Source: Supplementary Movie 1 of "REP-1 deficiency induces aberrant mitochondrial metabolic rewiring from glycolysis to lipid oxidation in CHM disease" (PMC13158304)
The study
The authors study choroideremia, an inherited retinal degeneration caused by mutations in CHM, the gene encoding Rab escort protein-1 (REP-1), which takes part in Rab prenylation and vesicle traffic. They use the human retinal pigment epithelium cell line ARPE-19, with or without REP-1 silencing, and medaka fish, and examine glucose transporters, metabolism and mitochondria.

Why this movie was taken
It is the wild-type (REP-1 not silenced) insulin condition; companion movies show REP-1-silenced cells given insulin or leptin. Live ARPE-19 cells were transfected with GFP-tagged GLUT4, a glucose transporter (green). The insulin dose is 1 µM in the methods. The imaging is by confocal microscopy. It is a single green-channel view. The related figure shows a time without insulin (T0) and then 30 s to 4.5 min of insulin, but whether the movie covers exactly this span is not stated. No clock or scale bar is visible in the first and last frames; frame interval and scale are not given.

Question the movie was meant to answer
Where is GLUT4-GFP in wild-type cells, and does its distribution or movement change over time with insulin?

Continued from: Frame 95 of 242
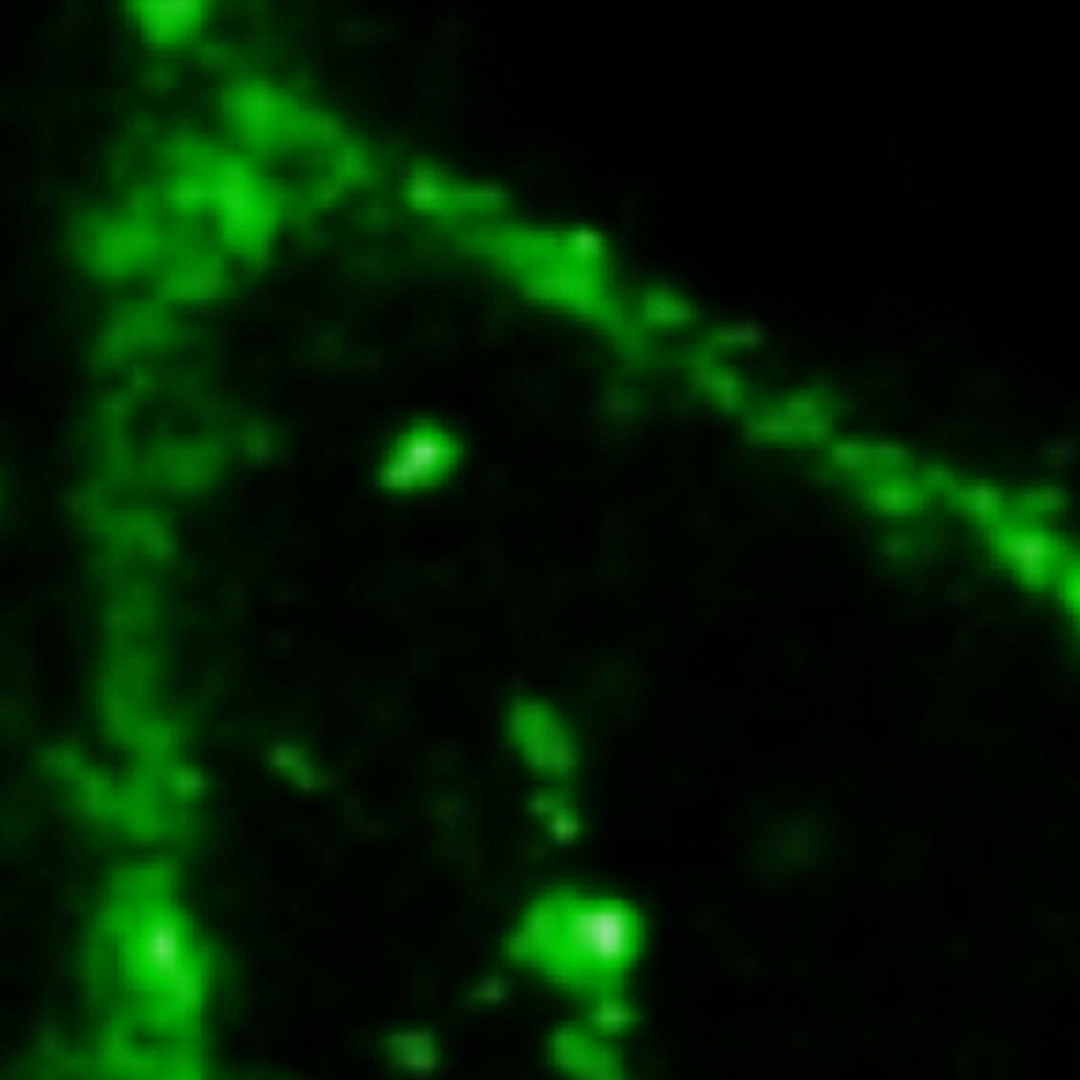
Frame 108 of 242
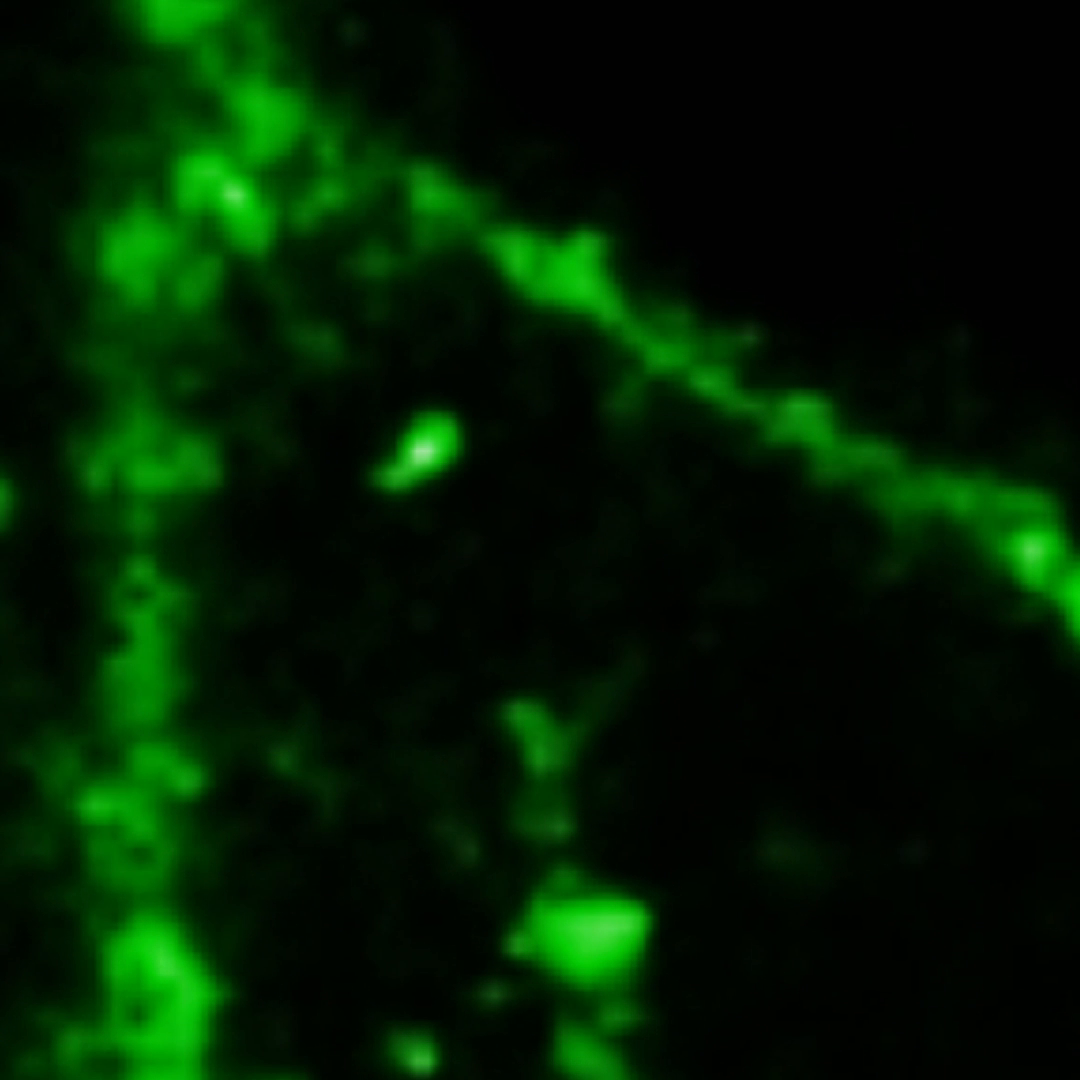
The GLUT4-GFP compartment near the corner again shows a tail pointing away from the corner, while its rounded body stays parked. The tail thins and dims midway but remains joined to the body throughout, and its tip keeps to the site of the stationary bead. One endosome with a flexible tubule would look like this, but so would an endosome docked or partly fused with a fixed vesicle; no carrier is seen to pinch off.

Fine tubules now show elsewhere. The oblong body next to the large store becomes forked, with a faint arm extending away from the contact border, perhaps a branching endosomal tubule or two crossing carriers. A short carrier beside the contact border lengthens into a thin, curved strand and then fades, and another faint strand appears briefly beside the store. Such shapes suit membrane drawn along microtubules, though passage through focus could also reveal and hide them.

Transporter at the corner separates into brighter patches, with faint puncta just inside at the end. These could be arriving, internalised or newly in focus. Both borders are near their brightest, well over half above the start, but the store and the signal beyond the contact border have risen with them, which delivery from stores alone would not predict.

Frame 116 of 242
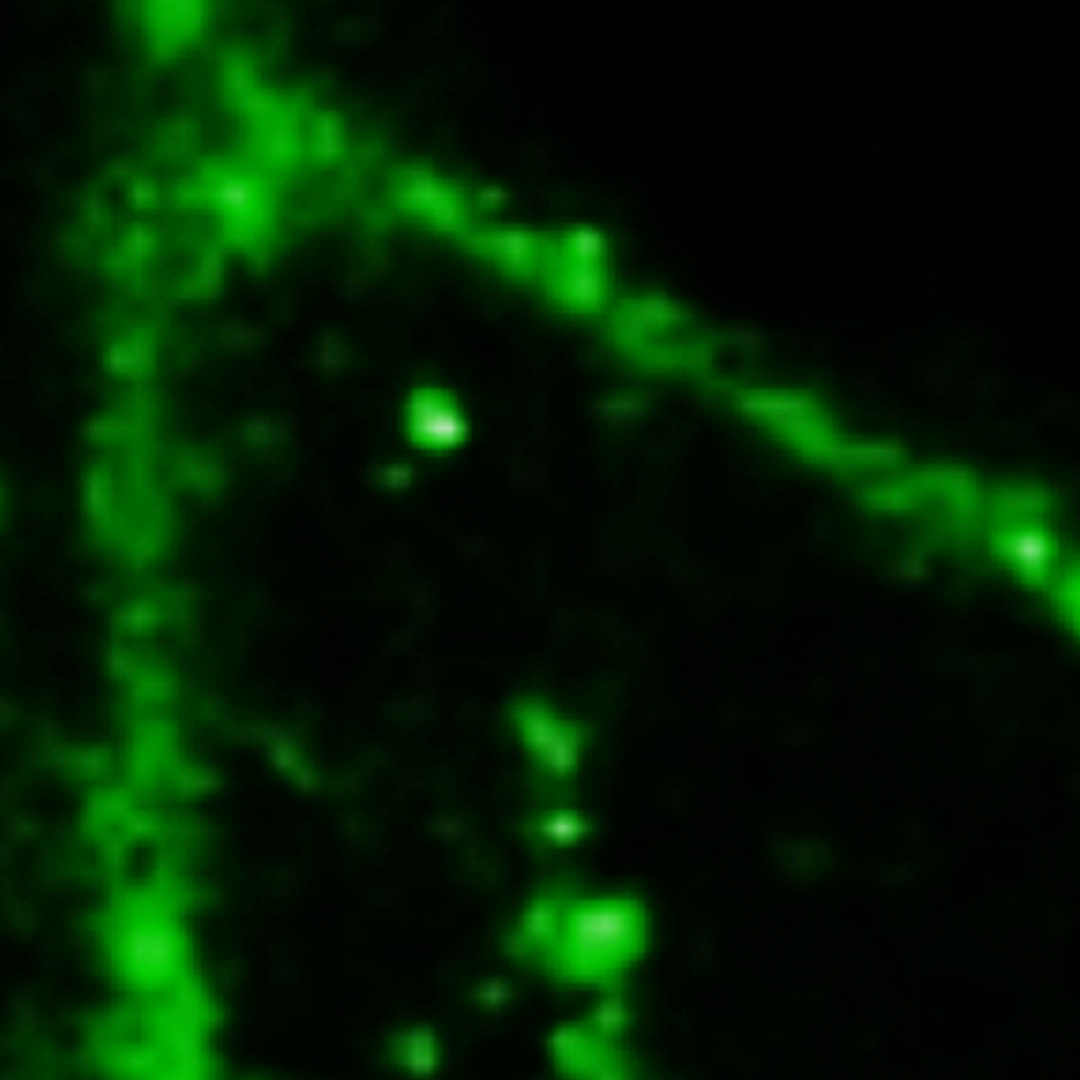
The GLUT4-GFP compartment near the corner separates from the stationary bead. Its body rounds up slightly closer to the free edge, leaving a dim, distinct punctum where the tail tip lay, which is also where a fixed punctum lay before the compartment arrived. Undocking from a stationary vesicle is therefore at least as likely as fission of a recycling tubule; a neck too thin or out of focus to see is also possible, and earlier separations here reversed. Everything changes in one step between runs of near-identical images, so the order of events is lost.

Next to the large store, the forked carrier loses its faint arm, and its dim lower part gives way to a compact, bright bead, perhaps a tubule condensing into a vesicle or a carrier entering focus. The thin strand beside the contact border is visible again, so its earlier fading was probably a focal change.

At the corner, transporter patches merge into a mass joined to the free edge, while the patch facing the contact border disperses into a mesh. The faint puncta just inside mostly disappear, but no fusion is seen. The free edge holds its gain of more than half over the start, shared by the contact border and the persisting store.

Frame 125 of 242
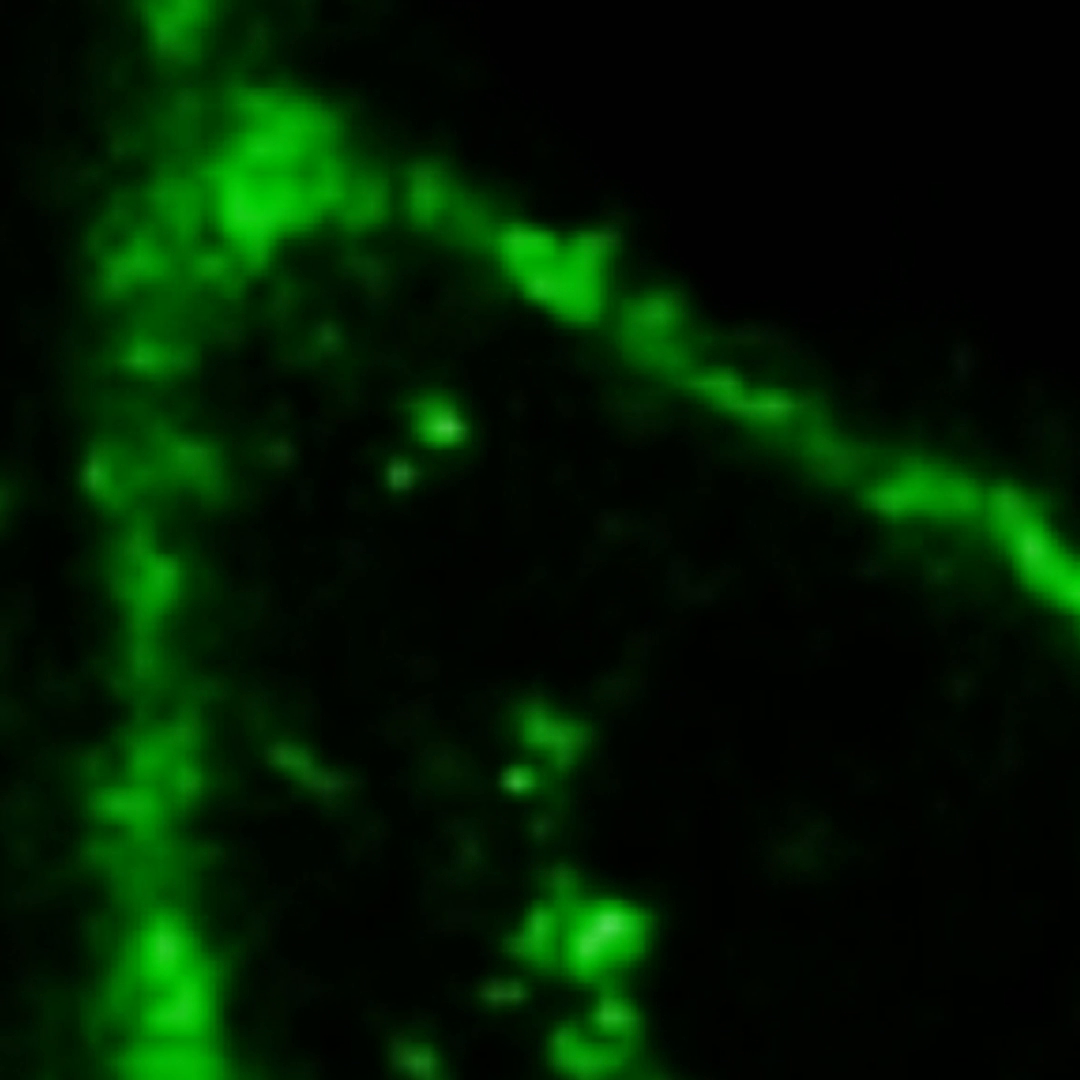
The GLUT4-GFP compartment near the corner and the stationary bead stay apart but close together. The rounded body nudges toward the free edge, then slips back and dims, while the bead sharpens in place. Two successive changes without rejoining favour real separation, though an unresolved neck could still hold them.

Next to the large store, the upper carrier first stretches toward the bright bead, then shortens; a bead now sits against it and the old position is nearly empty. The bead may have been drawn along a tubule, or one carrier replaced another in focus. The store resolves into two lobes, and the cluster beyond it curls into a partial ring, perhaps transporter in the limiting membrane of a larger endosome or a bent tubule.

At the corner, membrane opens into a mesh, then packs into one mass as the adjacent free edge becomes patchier, which favours redistribution or folding over net delivery; no fusion is visible. The long rise in signal now ends: in the last step the haze beyond the contact border drops by about a third and the whole view dims slightly. The neighbouring membrane may be parting from this cell, or the focal plane may be rising.

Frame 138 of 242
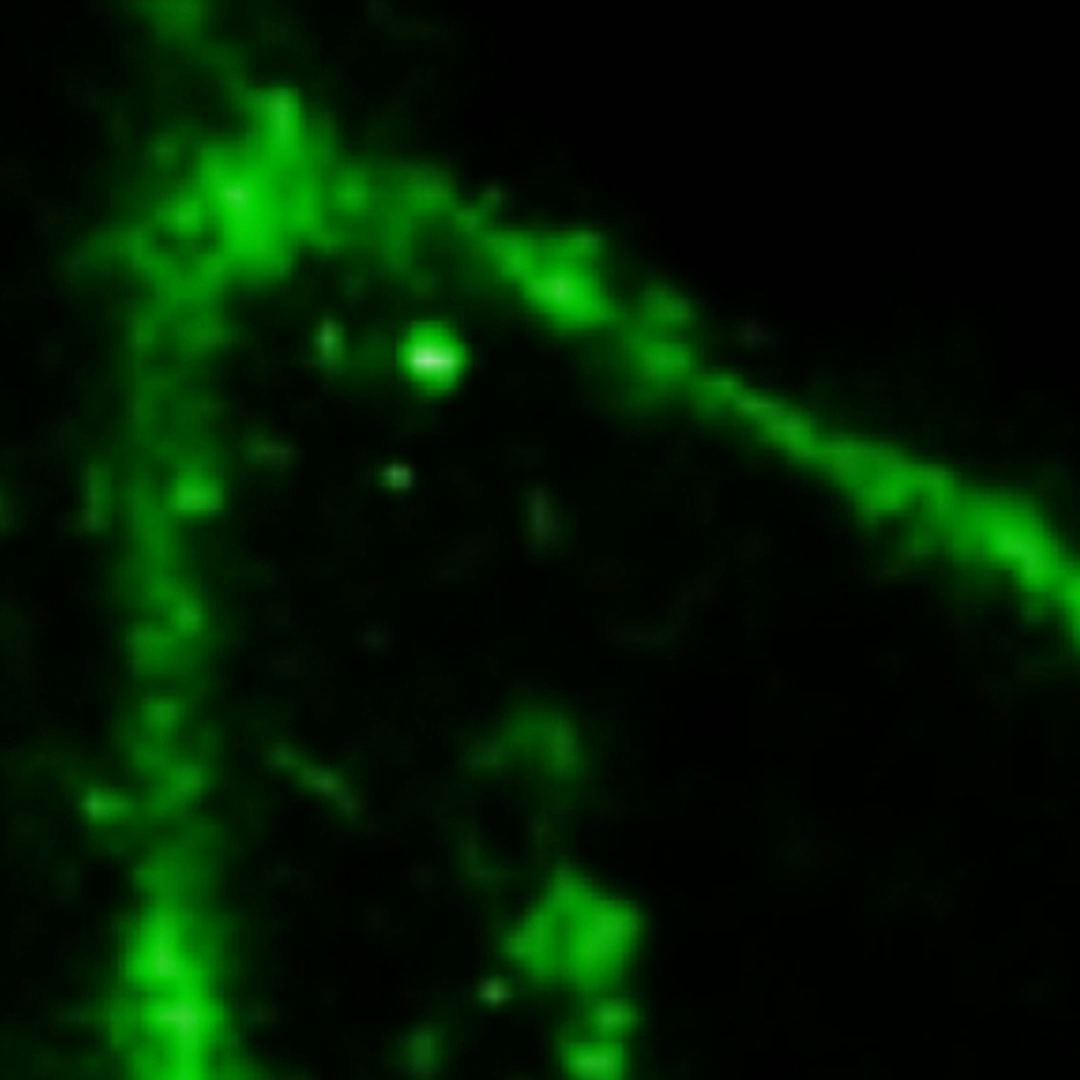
The GLUT4-GFP compartment near the corner appears to pull away from the stationary bead. The pair first dims, then sharpens and almost touches, and in one late step a brighter, rounder body lies closer to the free edge while the bead stays behind. Because the body had dimmed and the step is longer than any before it, a different carrier entering focus is possible. If it is the same one, a tether would have to be long and too thin to see, and a sudden run after parking suits motors re-engaging on a microtubule. The body still stops short of the edge, so this is transport toward the surface, not delivery.

Next to the large store, the upper carrier and its bead give way to a thin arch with faint arms, which persists. It may be a curved tubule or the limiting membrane of a swollen endosome. The store packs back into one mass, and the partial ring is lost.

The contact border begins to shift inward and its lower part dims, while signal beyond it and beyond the corner keeps fading. The bead does not shift, so this is not simple drift; the border may be retracting, or a different level of the cell may be in focus. The free edge holds its earlier gain without adding to it.

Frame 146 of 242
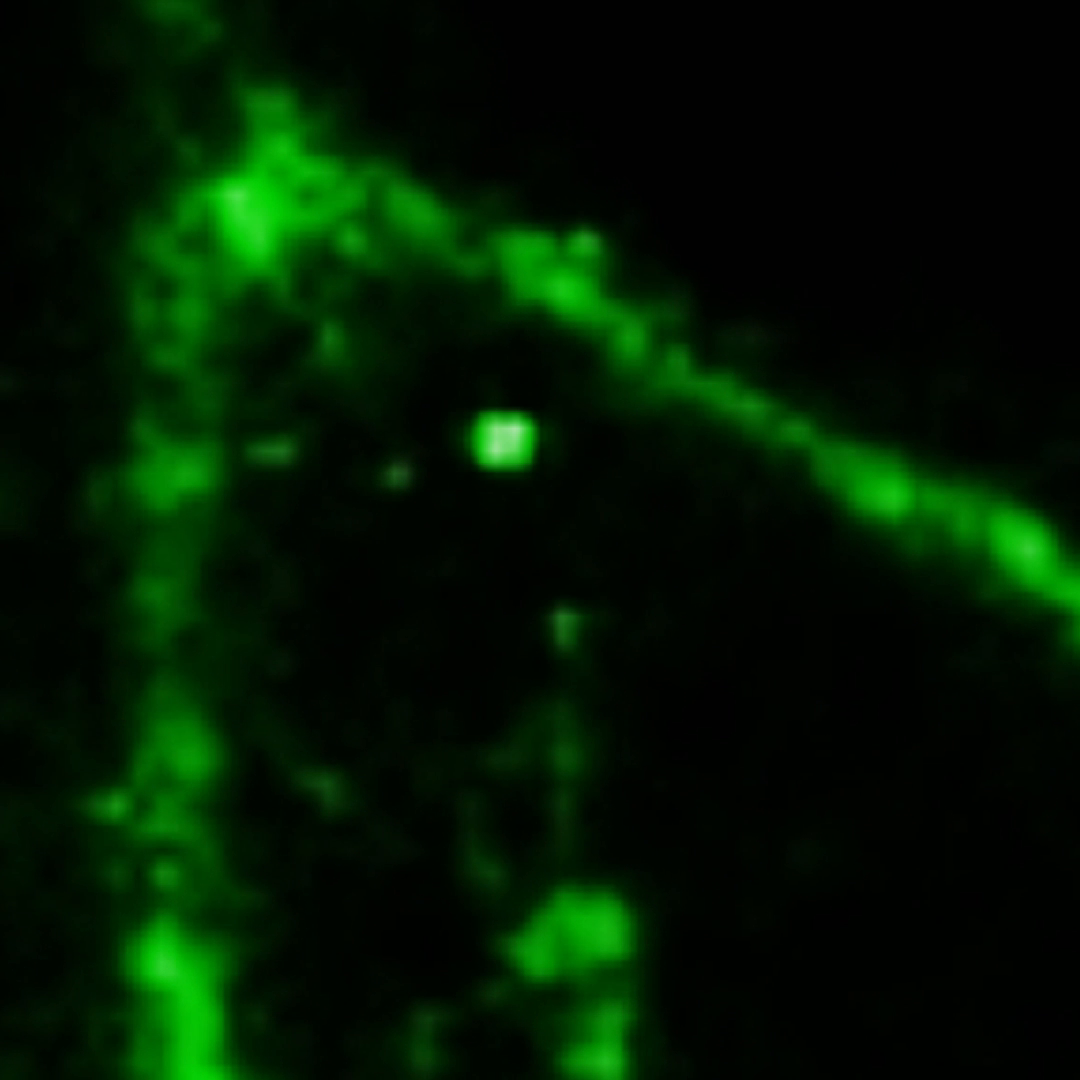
The GLUT4-GFP compartment near the corner, if it is the same body, reverses its course: in one step, the longest so far, it moves deeper into the cytoplasm and away from the corner, ending farther from the free edge than after its jump. So my reading of that jump as transport toward the surface was too directional. Back-and-forth runs are common for endosomes pulled by opposing kinesin and dynein (PMC10662051), though switching tracks, cytoplasmic flow or one carrier replacing another in focus could also do this. It stays compact and bright, so it has not fused. The stationary bead remains in place and dims, with no link visible.

Next to the large store, the arch gives way to a thin, straight strand with a punctum beyond its far end. This suggests a tubule drawn along a microtubule, perhaps with a carrier released or merely newly in focus. A short rod sharpens beside the contact border without visibly joining it. The contact border edges further inward and the haze beyond it keeps fading. The free edge becomes smoother in places and the store persists, with no clear net delivery.

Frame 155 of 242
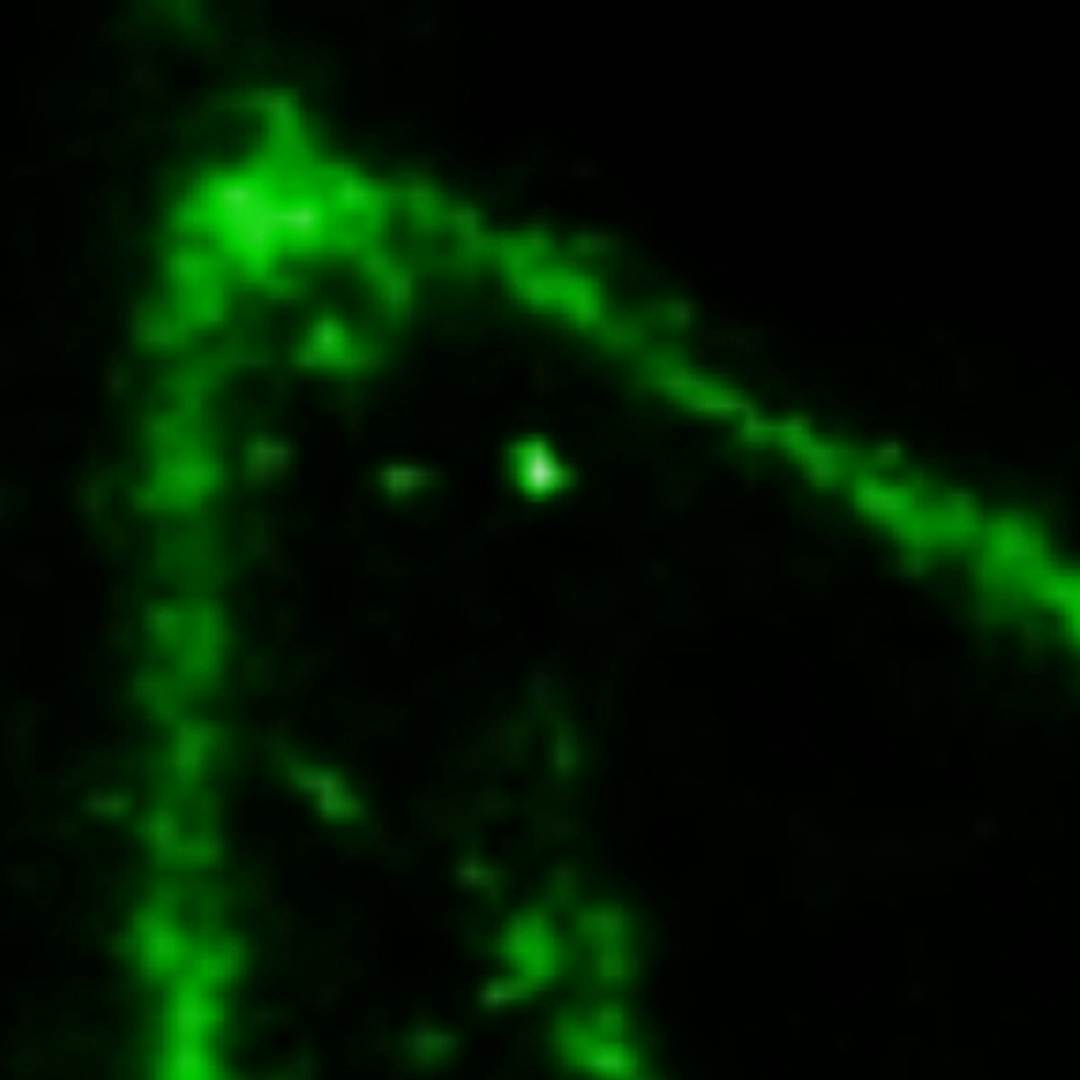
The GLUT4-GFP compartment near the corner keeps travelling away from it, roughly alongside the free edge, in two progressively smaller steps. The stationary bead stays behind and stretches slightly, so the gap between them widens without a visible link, as expected for two separate carriers. The compartment elongates, then shortens around a small point, as a flexible endosome under motor pull or a rotating lobed one would.

At the corner, a faint inner punctum brightens first; the transporter mass beside it then broadens and sends an arc of membrane inward, partly enclosing the punctum. This could be a membrane fold, an endocytic intermediate or vesicles clustering beneath the surface. The local gain could include delivery, but no fusion is visible and the free edge does not brighten overall.

The contact border keeps moving inward, its lower part dims, and most of the signal beyond it and beyond the corner is now gone. At the same time the large store opens into separate lobes as the strand next to it fades and its outlying punctum is lost. A change of focal level would do all of this together; border retraction with loosening of the store is the alternative. No carrier is seen leaving the store for the surface.

